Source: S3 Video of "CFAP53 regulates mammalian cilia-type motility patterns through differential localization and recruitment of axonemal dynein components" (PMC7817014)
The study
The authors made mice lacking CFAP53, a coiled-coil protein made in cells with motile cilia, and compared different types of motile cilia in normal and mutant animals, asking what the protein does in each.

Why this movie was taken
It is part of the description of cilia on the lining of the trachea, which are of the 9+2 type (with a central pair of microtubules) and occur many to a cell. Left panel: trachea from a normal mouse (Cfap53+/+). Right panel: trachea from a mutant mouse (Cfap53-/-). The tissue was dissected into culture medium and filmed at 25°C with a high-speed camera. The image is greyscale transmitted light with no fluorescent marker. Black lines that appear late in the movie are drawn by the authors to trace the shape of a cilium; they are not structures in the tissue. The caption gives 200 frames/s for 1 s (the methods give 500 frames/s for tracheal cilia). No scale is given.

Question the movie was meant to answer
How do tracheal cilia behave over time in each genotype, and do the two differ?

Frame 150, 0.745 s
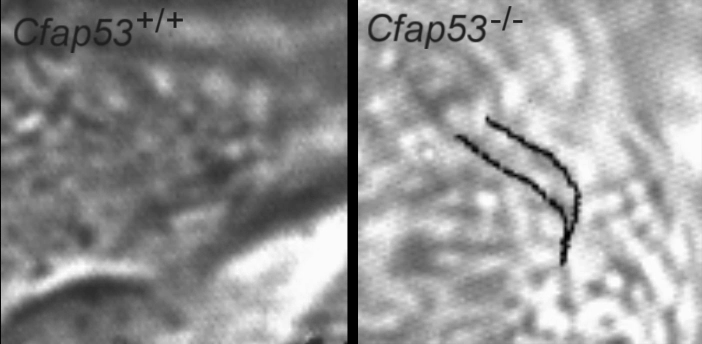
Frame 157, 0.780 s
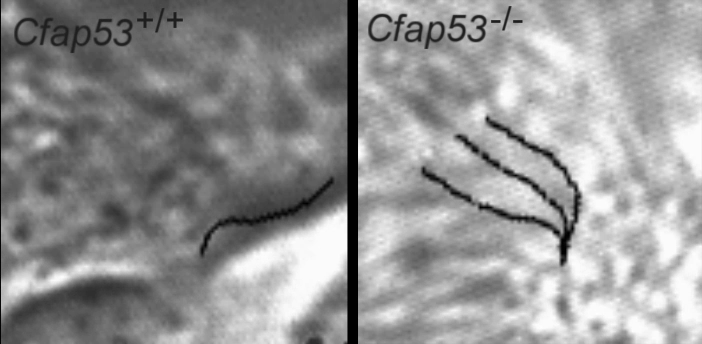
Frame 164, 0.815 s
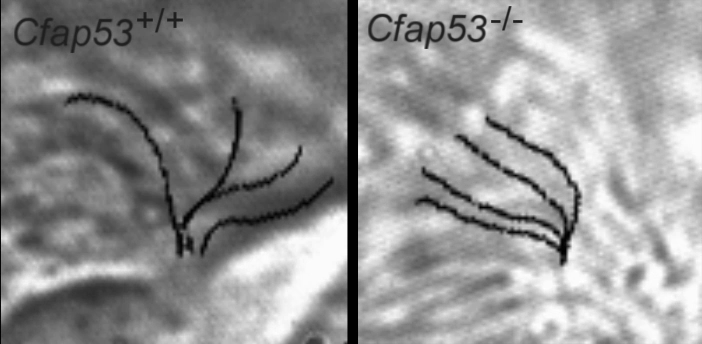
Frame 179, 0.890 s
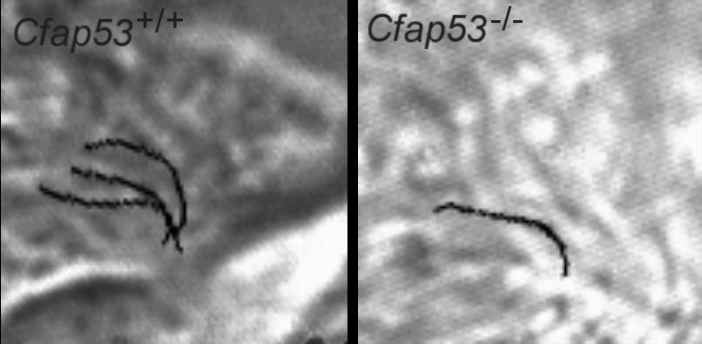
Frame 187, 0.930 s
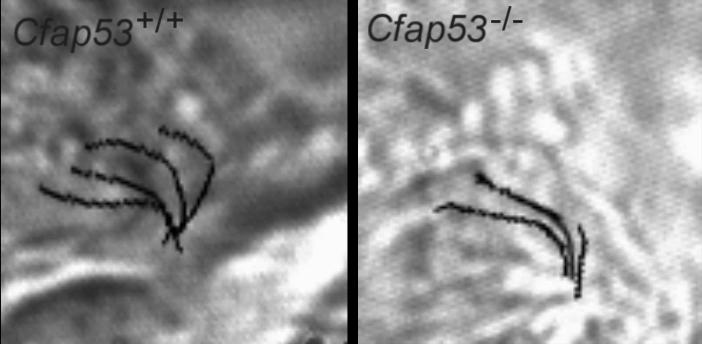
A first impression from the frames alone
The swing is about a third as wide without CFAP53, yet beat period is nearly unchanged. Seen: the traced normal cilium covers about 140° in all and the mutant about 50°, while both fields repeat about every 260 ms at the captioned rate (up to about 310 ms at the normal outer margin). Known: complete outer-arm loss usually slows the beat markedly, while inner arms mainly shape the bend. Inference: the pattern fits partial outer-arm loss, or disturbed doublet mechanics or dynein switching, better than simple complete outer-arm loss. The movie cannot separate these.

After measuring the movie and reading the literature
Narrower swing, similar beat rate, without CFAP53
In one film pair, a traced airway cilium lacking CFAP53 sweeps about a third of the normal angle while its field repeats about as often as the normal one; the paper reports the smaller angle, and the slowing it also reports leans heavily on pooling faster heterozygous animals with the normal controls.

The test that would decide this, many side-on cilia in several animals per genotype, cannot be run: the paper gives one Cfap53 tracheal movie, with one field and one traced cilium per genotype. Claims below concern that pair unless stated.

Tracheal cilia clear mucus by sweeping widely one way and returning. The first reader noted that without CFAP53 the sweep is about a third as wide while the interval between beats hardly changes. Both halves hold. The traced normal cilium spans about 135 degrees, the traced mutant about 49. In the untraced frames, 74 of 74 beating mutant tiles move more slowly than the lower quartile of 49 normal tiles, and movement per beat is about a third as large. Whole-field speed gives a milder ratio, just over half, so the exact figure is loose; many mutant cilia also look end-on, which would shrink both measures. The period is 52 frames in the mutant and 58 in the normal field, and only 9 of 74 mutant tiles are slower than the normal median.

The paper reports the smaller angle and draws it from this movie. That half is not new. It also reports significantly reduced frequency, which this clip does not show. Its plot mixes 12 wild-type and 6 heterozygous control points. My readings reproduce the published p of 0.0041 when pooled; wild types average 5.1 Hz, heterozygotes 11.1 and 18 mutants 4.2. Wild type against mutant alone gives p of 0.056 by t test and 0.11 by rank test, though another dot count gives 0.046. A reviewer had already raised the pooling and overlap. So a modest slowing remains quite possible. Single clips can also mislead: the Dnah9 clips run opposite to the Dnah9 plot, and partial outer-arm loss does lower frequency in zebrafish sperm.

The reader's preference for partial over complete outer-arm loss agrees with the micrographs: most of 40 mutant axonemes keep five to eight of nine arms, and missing arms are marked at several levels along the cilium. Length is normal, so shorter cilia are not the reason. That arm loss causes the narrow swing is untested; inner arms were not assessed, and doublet mechanics stay open.

Verdict: a true observation in one film pair, mostly in the paper already. What is left is a caution: the reported slowing leans heavily on heterozygotes, and swing may be the larger defect. Littermates scored blind by genotype, with animals as the unit, would settle it.

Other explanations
1. View angle. Many bright dots in the mutant field look like cilia seen end-on, so a projected swing, and projected speed, may be too small; the traced cilium was hand chosen. Not testable here. 30% for a sizeable part of the difference; unlikely as all, since the authors state a smaller angle in general.
2. A real frequency fall that this clip misses. Two mutant points lie below 2 Hz, the +/+ vs -/- test is borderline, and S7/S8 run opposite to Fig 6G. About 50% that a modest true slowing (10-25%) exists; about 10% that it is as large as the pooled 40%.
3. Panels filmed at different rates or magnifications. Caption 200, Methods 500 frames/s, two cameras, no scale. At 200, 3.45 and 3.85 Hz fall inside the plotted ranges; at 500 the mutant would be about 9.6 Hz, above every mutant point. 5%.
4. Inner-arm defect or altered doublet mechanics. The movie cannot separate this from outer-arm loss. About 35% as an important contributor.
5. Complete outer-arm loss. Contradicted by Fig 7K.

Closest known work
Nearest: PMC7817014 (source, opened): same movie, smaller angle, partial outer-arm loss, frequency reduced against pooled controls. Left as new: only the reading of 2H by genotype, which a reviewer partly raised.
PMC10139691 (opened passages): zebrafish sperm; partial outer-arm loss (calaxin) gives a regional waveform defect and decreased frequency, complete loss (armc4) slow beating with mostly normal waveform. Similar in that partial loss disturbs waveform; differs in cell type, distal pattern and a frequency drop, which counts against frequency being spared.
PMC4519062 (opened): Dnah11 lrm5 mice, normal tracheal frequency; tracheal amplitude not given.
PMC7690114 (opened passages): DNAH11 patients range from static or slow and stiff with low bending to hyperkinetic; no matched frequency and amplitude.

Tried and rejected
Timing strokes from the traces was dropped: trace sets stay on screen for many frames (mutant, 160-178). S4 frequency was dropped because of resampled frames. A dwell between mutant strokes was considered from the stronger rhythm in frame differences, but better synchrony explains it equally. A check returned nothing; rerun smaller as a check. Searches for an independent report of tracheal frequency and amplitude in Cfap53-null mice found only the source. Not runnable: many cilia per animal, side-on view, genotype-blind frequency, arm counts on filmed cells.

